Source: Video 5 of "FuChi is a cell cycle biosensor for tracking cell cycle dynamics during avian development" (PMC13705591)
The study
The authors made a transgenic chicken line (FuChi) carrying a three-part fluorescent cell cycle reporter, H1.0-Fucci(CA)2, and examined the reporter in cultured cells, fixed tissues and live embryos.

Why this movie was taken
It is part of the survey of reporter activity in early embryos, here in the head fold region (label "Head fold"). The embryo is an untreated FuChi embryo; early embryos were cultured on filter paper, ventral side up, at 37 °C. Left panel: mCherry-hCDT1 (magenta) and mVenus-hGMNN (green). By design, magenta only means G1, green only means S, and both together (whitish) mean G2 or M. Right panel, same field: H1.0-mCerulean (cyan), a histone label for nuclei in all phases. Confocal, one image every 10 min; the printed clock runs from 0 to 840 min. Scale bar 100 µm. Exact stage, orientation, and whether frames are projections are not stated for this movie.

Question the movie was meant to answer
What cell cycle phases are nuclei in, and how are cells arranged, as the head fold forms over time?

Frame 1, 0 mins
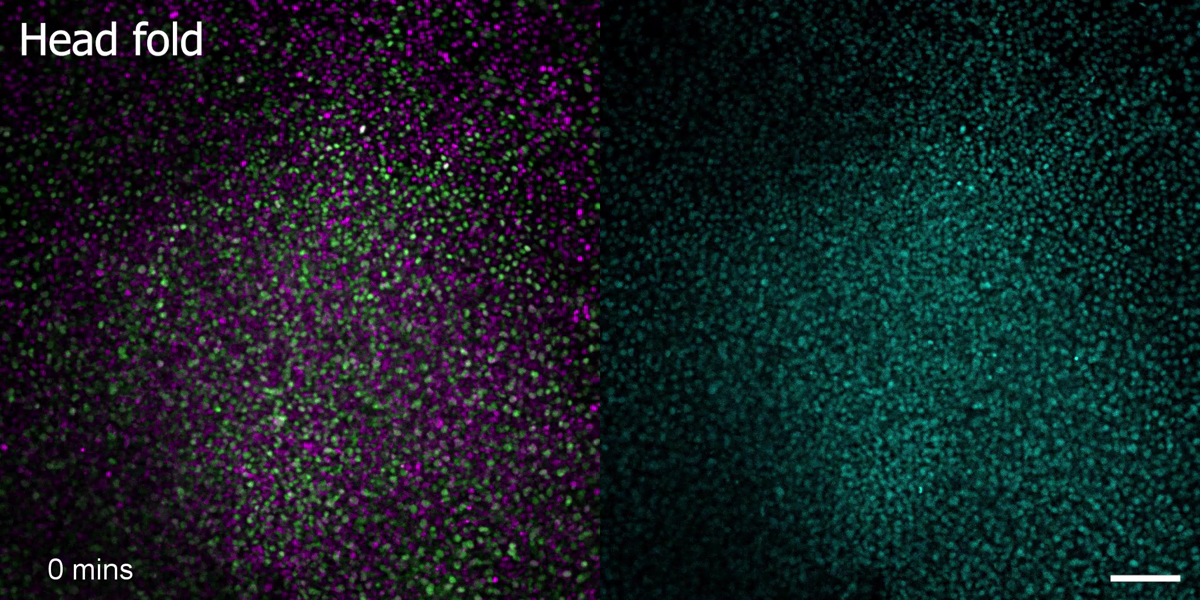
The flat anterior sheet of an early chick embryo is about to bend into the head fold. From other work, the ectoderm here includes the future brain plate, with mesoderm and endoderm beneath it. As they bend together, the head lifts off the blastoderm and the endoderm is drawn into the foregut pocket. With the ventral side up, the endoderm should lie nearest the lens, so nuclei of several layers may overlap here.

The reporter reads protein destruction. The CDT1 fragment is destroyed during S phase and returns in G2. The geminin fragment is destroyed from late mitosis through G1. CDT1 alone therefore marks G1, geminin alone S, and both G2 or M, while H1.0-mCerulean shows every nucleus. The movie asks whether phase patterns change as the tissue folds.

At the start the cells are cycling asynchronously: G1 and S nuclei lie intermingled, with scattered double-positive nuclei, so neighbours do not share a phase. Histone-labelled nuclei are most crowded in a broad central region, probably thicker tissue such as neural plate, and sparser around it. G1 nuclei seem more common in part of the sparser periphery, though layer and focus could contribute. No clear fold edge has formed.

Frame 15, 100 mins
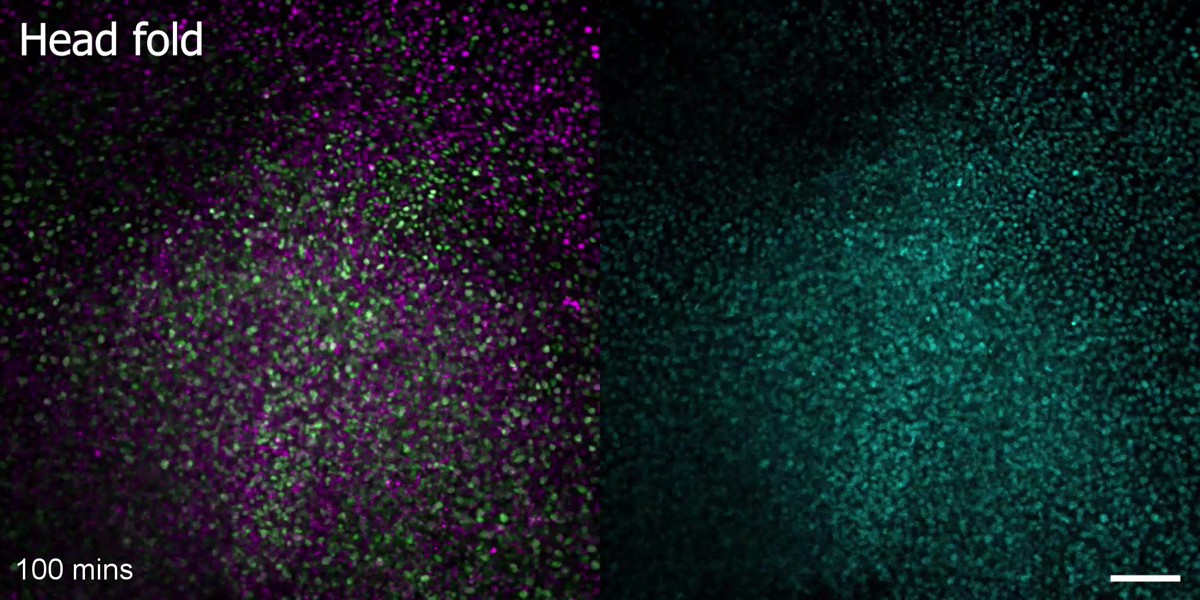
The anterior sheet is beginning to take on relief while its flanks move. Flank nuclei drift about 40 µm headward and 15–25 µm toward the midline in 100 minutes, whereas midline nuclei shift little. In other work, anterior ectoderm cells gather to the head axis before the brain forms (PMC9581324), so this may be the start of that convergence, although the layer in view is not identified.

H1.0-mCerulean shows the dense central tissue gaining a clearer, curved front border, with a nucleus-poor band ahead of it on one side that deepens gradually. That suits slow bending of a sheet better than abrupt cell loss. The border is probably the incipient head fold, with tissue ahead of it tilting out of the focal plane; local thinning, or drift in focus, could contribute.

G1, S and double-positive nuclei stay intermingled on the dense side, with no wave of phase change tracking the border. Bending therefore does not visibly require synchronized cycling. The G1-rich sparse periphery persists, while S nuclei remain conspicuous in a patch beside the dense tissue, which suggests a regional difference, although different cell layers may be in view.

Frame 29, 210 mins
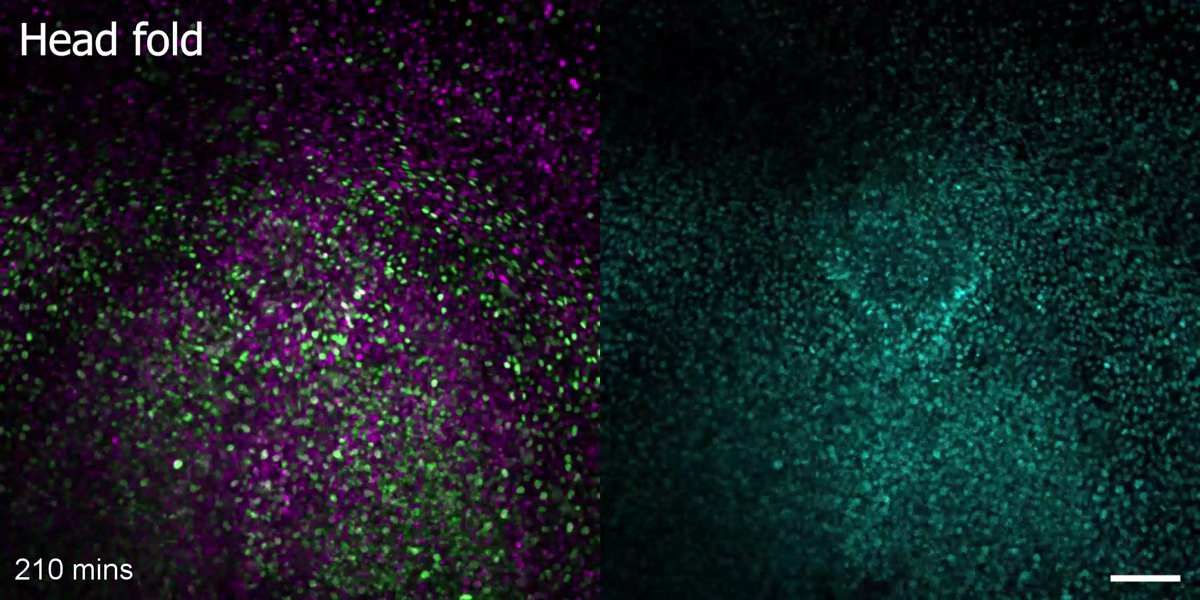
The flanks are now converging strongly on the midline as the head fold starts to sculpt the dense tissue. Nuclei on both sides move about 70 µm inward in 110 minutes, while midline nuclei turn tailward by about 50 µm. Such gathering fits anterior ectoderm cells streaming to the head axis in other chick embryos (PMC9581324), though mesoderm or endoderm could be moving too.

Where the streams meet, H1.0-mCerulean nuclei, fairly even at 100 minutes, draw into a curved line by about 170 minutes, which sharpens by 210 into a bright V- to U-shaped rim bounding a rounded domain. This is probably a crease where the sheet bends, so nuclei stack along the optical path or rise toward the lens. It could be bending neural plate or endoderm; layer and orientation are uncertain.

Beside the domain, many nuclei now look elongated and share an oblique alignment, consistent with tissue stretched or tilted around the bend.

A few bright double-positive (G2 or M) nuclei lie on the rim, but their brightness coincides with the histone peak, so stacking could explain it. Elsewhere G1 and S nuclei remain mixed, with S nuclei prominent in the flanks, so bending still proceeds without evident synchrony.

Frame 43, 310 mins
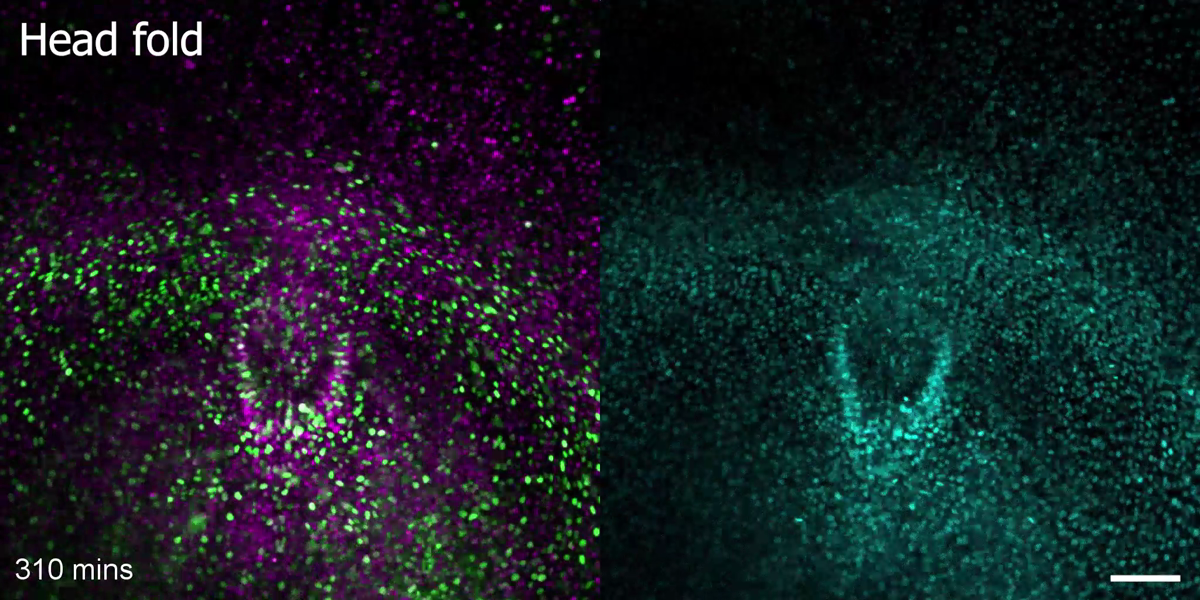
Converging flanks and a tailward midline flow are turning the shallow crease into a steep-walled pocket. Flank nuclei move roughly 90–115 µm inward in 100 minutes, the fastest convergence so far. The H1.0-mCerulean rim closes into a distinct U by about 260 minutes, then narrows, its closed end shifting roughly 125 µm toward the tail. Midline nuclei move about 95–110 µm the same way, so tissue movement accounts for most of that shift. The front border hardly moves, so the region between them lengthens.

Many rim nuclei now lie side by side with their long axes across the wall, as in a columnar epithelium seen edge-on, so the rim is more than stacked nuclei. A bending neural plate would look like this; foregut endoderm remains possible.

S nuclei now form a conspicuous arch across both flanks, while the midline ahead of the pocket is richer in G1. Double-positive (G2 or M) and S nuclei cluster at the closed end, with G1 nuclei interspersed. Phase is therefore becoming regionally biased in view, though not synchronized; inflow of flank cells and changing layers in focus could both contribute.

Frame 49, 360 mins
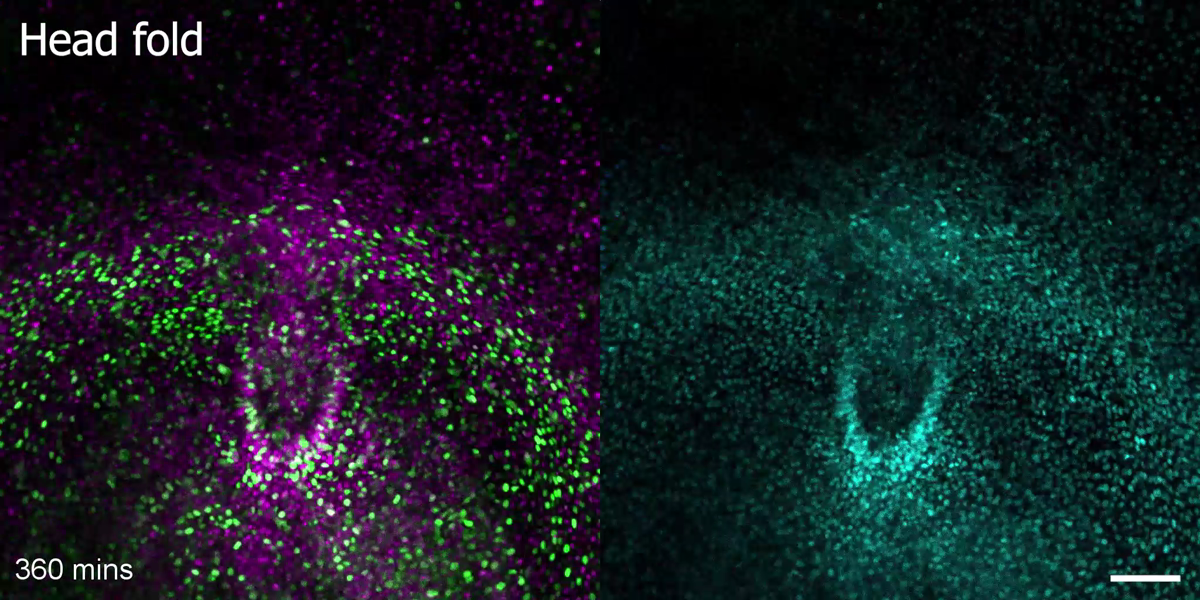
The pocket keeps moving tailward and deepening as convergence slows. Its closed end shifts about 40 µm in 50 minutes, somewhat slower than before, and the nuclei just behind it move equally far, so the pocket is carried with its tissue. Each flank moves about 40 µm inward. The front border moves much less, so the midline between them is still lengthening.

H1.0-mCerulean nuclei thin out just inside the closed end, leaving a dark hollow bordered by a thicker, sharper wall. Wall cells are probably tilting or packing together as the floor leaves the focal plane; deaths are not evident.

Foregut endoderm now looks less likely as a simple explanation. In other work the foregut entrance opens tailward, whereas this U is closed toward the tail. A neural groove cut obliquely remains an alternative.

One wall grows richer in G1, its double-positive nuclei becoming less obvious, while the opposite wall and closed end keep mixed phases. Cells may have divided into G1, but nuclei shifting through the optical plane could look the same.

The flanking S-rich arch persists as its tissue moves inward, which favours a real regional bias, although the same nuclei were not followed.

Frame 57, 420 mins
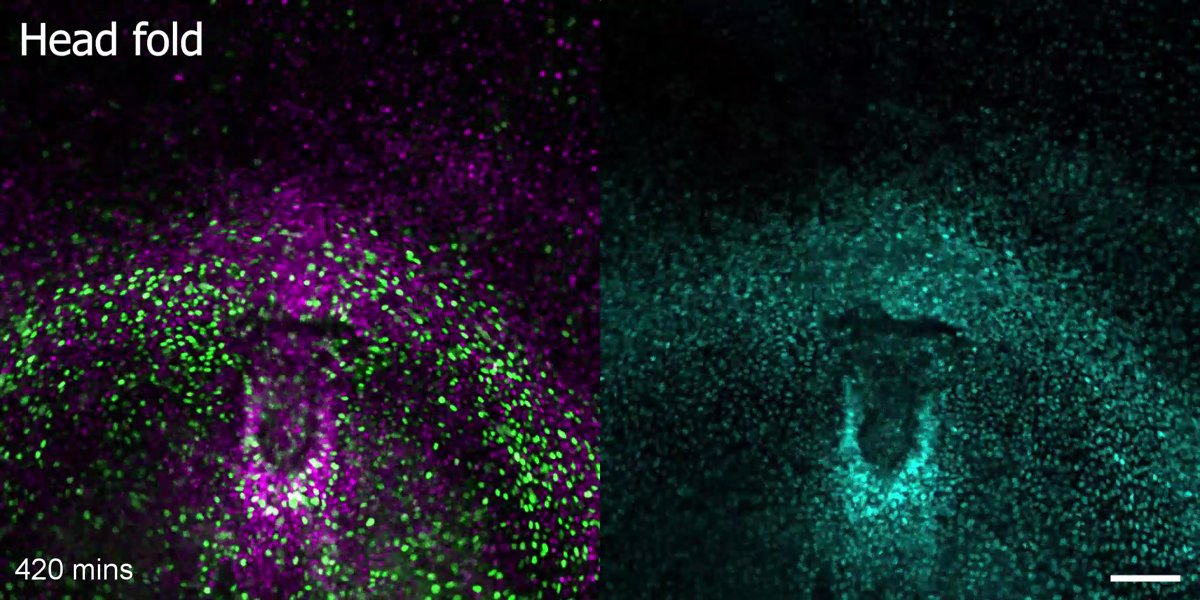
The head fold now seems to be forming an overhanging lip. A nucleus-poor hollow appears ahead of the U at about 390 minutes and narrows into a sharp transverse slit by 420, with the dense front tissue lying directly along its anterior edge. This is probably the space beneath a lip of endoderm and mesoderm, making it the first good candidate for the foregut entrance, which should face tailward. In other work that entrance appears with the head fold (PMC5007377). I was probably looking for the foregut in the wrong place when I considered the U; a tear or a gap between layers crossing the focal plane remains possible.

Behind the slit, the U narrows by roughly a fifth while each flank moves about 30 µm inward, which suits converging walls of a neural groove, though its layer is unproven. Its closed end and the tissue around it move about 40 µm tailward. A G1-rich midline strip extends tailward from it. In another FuChi embryo the forming notochord is enriched in the CDT1 reporter, so this strip may be notochord or its forerunner, but it is not labelled here.

Double-positive (G2 or M) nuclei still cluster at the closed end. S nuclei remain abundant in the arch continuous with the lip but become sparser beside the U, probably through tissue displacement or phase progression.

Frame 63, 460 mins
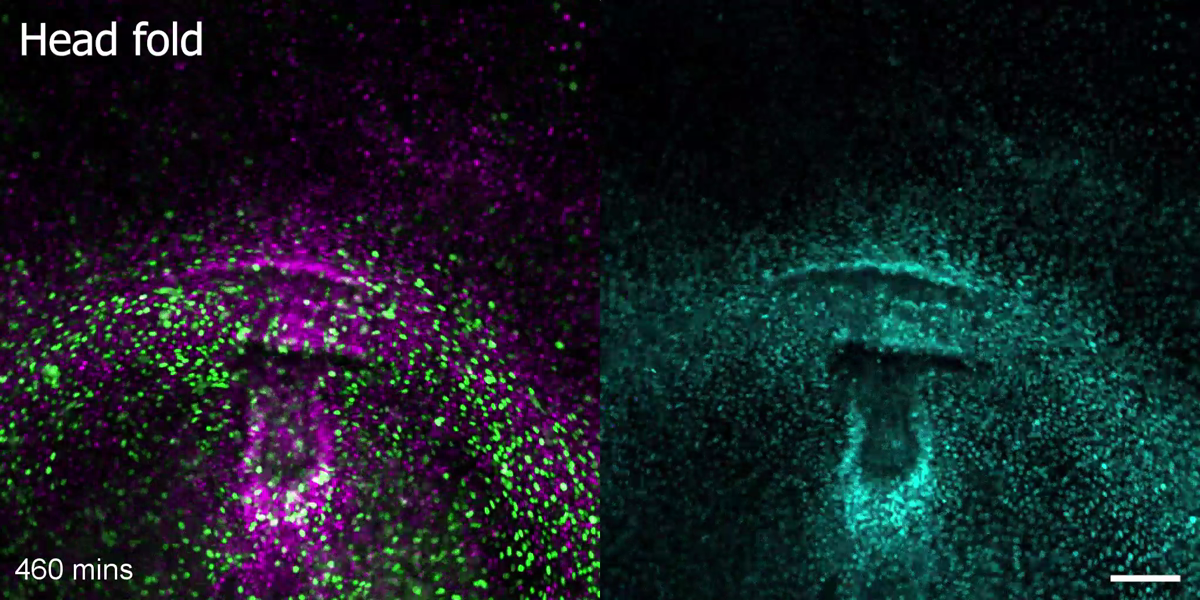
The lip is advancing tailward over the tissue behind it, as an early foregut entrance does in other work (PMC5007377). Its rear edge, marked by the slit, moves about 45 µm tailward in 40 minutes, while the tissue around the closed end of the U moves only about 20 µm, so the exposed stretch between them shortens. The lip therefore both rides a general tailward flow and outruns it. The slit stays sharp and travels with the lip, which makes a static tear less likely.

A second bend forms along the lip's front. H1.0-mCerulean shows a faint arc by about 440 minutes that becomes a bright, continuous crest by 460, with a nucleus-poor band behind it. The dense tissue's front, almost stationary until now, also moves tailward, so the sheet is probably rolling under here, turning nuclei edge-on, perhaps at the ectodermal crease of the head fold. A deeper layer entering focus could contribute.

The crest's middle is strongly G1-rich, whereas S nuclei persist in the flanking arch. The crest appears too quickly to need much cell division, so rearrangement of cells already biased toward G1 is more likely. Double-positive (G2 or M) nuclei still cluster at the U's closed end.

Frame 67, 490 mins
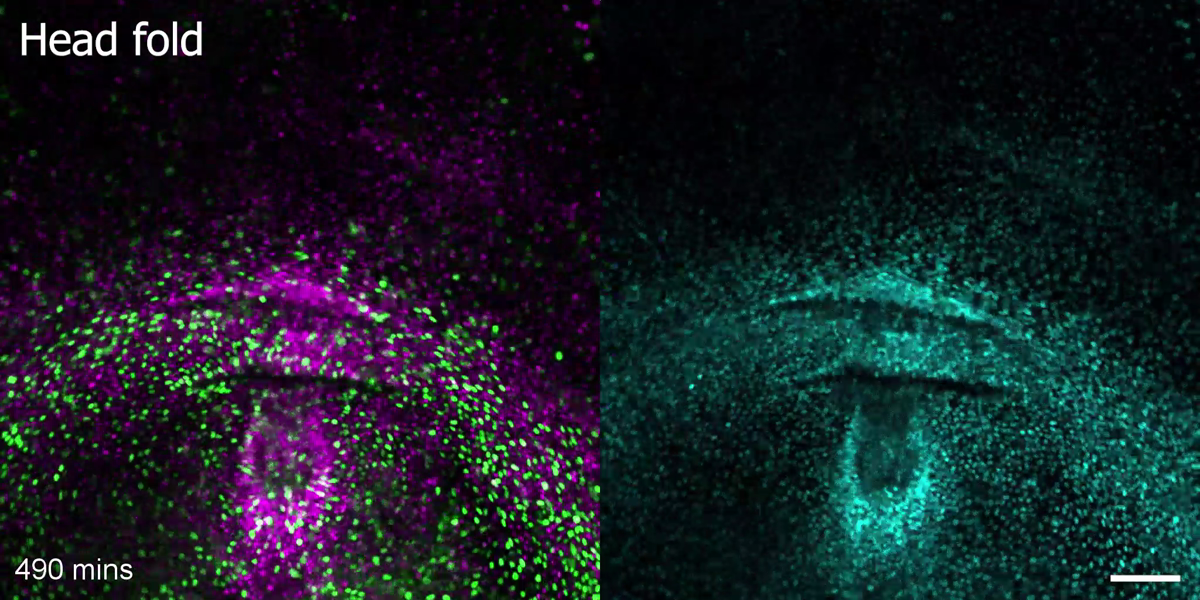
The head fold is now moving tailward as one unit while its entrance widens. The lip's rear edge and the front crest each shift about 30–35 µm in 30 minutes, keeping the strip between them nearly constant in length. The closed end of the U moves only about 15 µm, so the lip keeps covering the tissue ahead of it. The slit extends sideways from about 200 to more than 300 µm and thins into a shallow arc, as expected if flanking tissue joins a widening foregut entrance. This strengthens the foregut reading, though no labelled layer confirms it.

H1.0-mCerulean shows the crest broadening from a thin line into a crescent, with a sharper dark cleft behind it. More of a tilted sheet is probably turning into view, so my edge-on explanation covers only part of it.

The crescent's middle stays G1-rich and the flanks S-rich, while double-positive (G2 or M) nuclei persist at the U. The folding cells therefore largely keep their regional phase bias as they move.

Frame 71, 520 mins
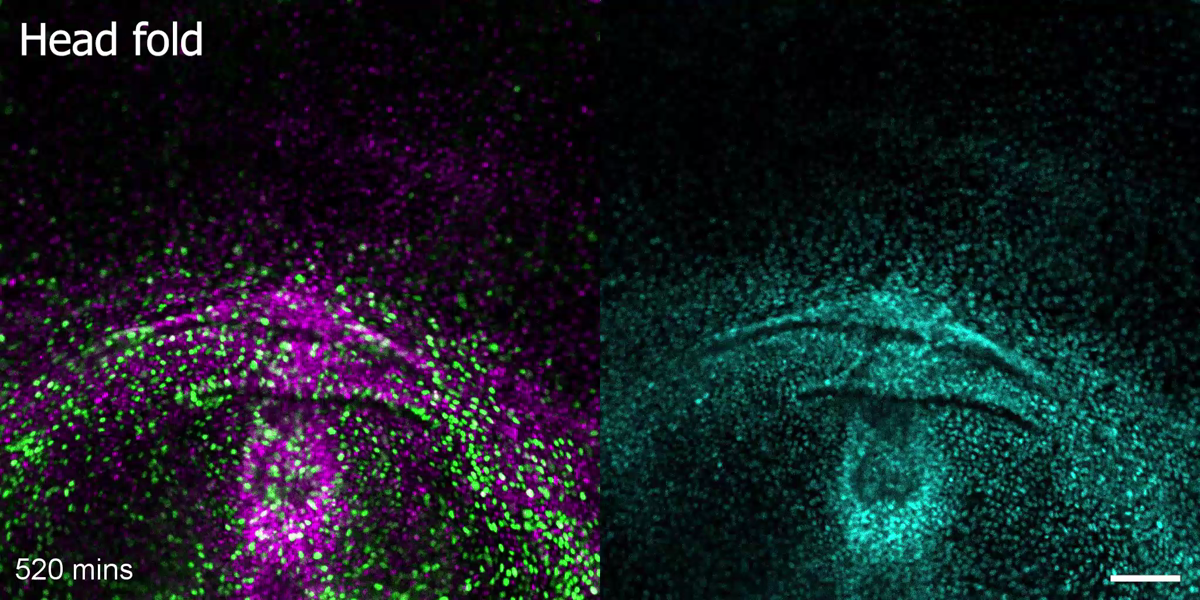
The head fold is now curving around the front of the embryo, with one flank advancing faster than its midline. The lip's rear edge moves about 30 µm tailward at the midline, as steadily as before, but on one flank its end extends outward and about 60 µm tailward, bowing the slit into an arc. This suits a foregut entrance whose side folds are joining in, although the other flank barely changes.

H1.0-mCerulean shows the front crest lengthening from roughly 350 to 500 µm and resolving into two arms that meet unevenly near the midline, so the flanking sheet is probably bending too.

One arm carries a streak of elongated, apparently double-positive nuclei, so the crest is more mixed than the G1-rich middle I emphasized; overlapping S and G1 nuclei could mimic G2 or M here. S nuclei still line the advancing flank.

Nuclei fill the front of the U's hollow, leaving a small oval, while its closed end moves tailward at about half the lip's pace. Its floor may be rising or its walls converging, but its blurred rim makes a focal shift equally plausible.

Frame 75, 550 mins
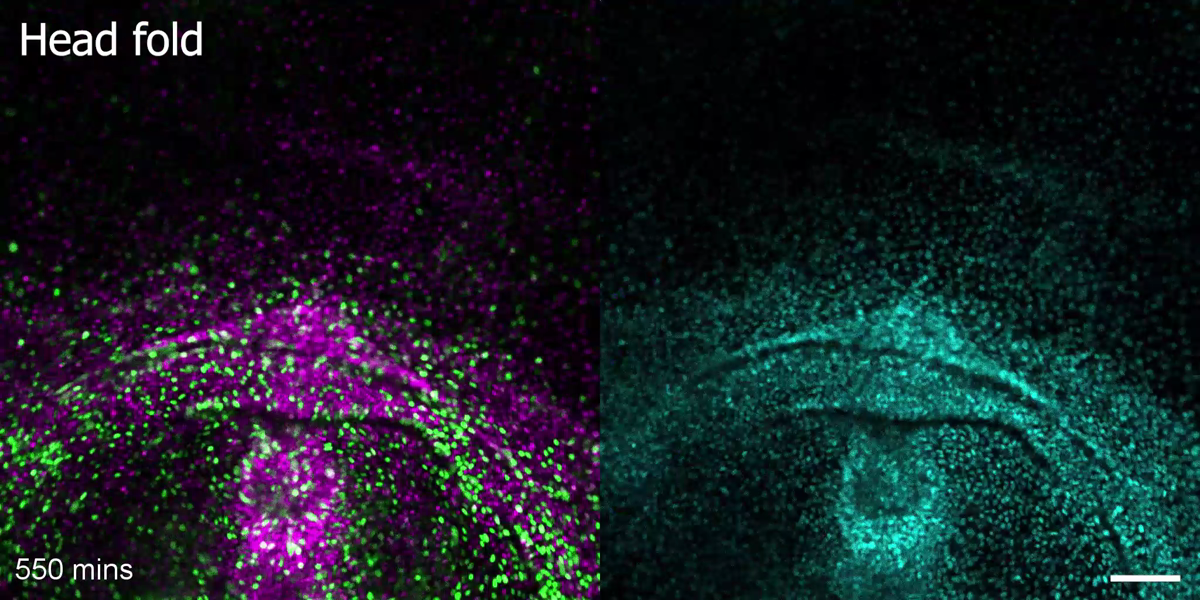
The head fold keeps advancing tailward while a second cleft opens along one flank. The lip's rear edge moves about 30 µm in 30 minutes at the midline and about 40 µm at its leading flank end. Just outside that end, a new dark cleft, roughly 200 µm long, runs tailward along the flank. It lines up with the front crest's cleft rather than with the lip's slit, so the outer bend is probably spreading into the flank alongside the foregut entrance. The other flank's lip still lags, although its tissue slides about 20 µm toward the midline; a tilted embryo relative to the focal plane could explain the lag as well as a real asymmetry.

The crest's two arms join into a smoother arc that moves tailward with the lip, so the front bend and the lip still travel together. S nuclei crowd along the newly folded flank edge, while the midline lip stays G1-rich.

The apparently double-positive streak on one crest arm gives way to mainly G1 signal within 20 minutes, which makes overlap of S and G1 nuclei more likely than a cohort in G2 or M.

The U's closed end moves less than the lip, which continues to cover its front. Double-positive nuclei now ring its hollow, intermingled with G1.

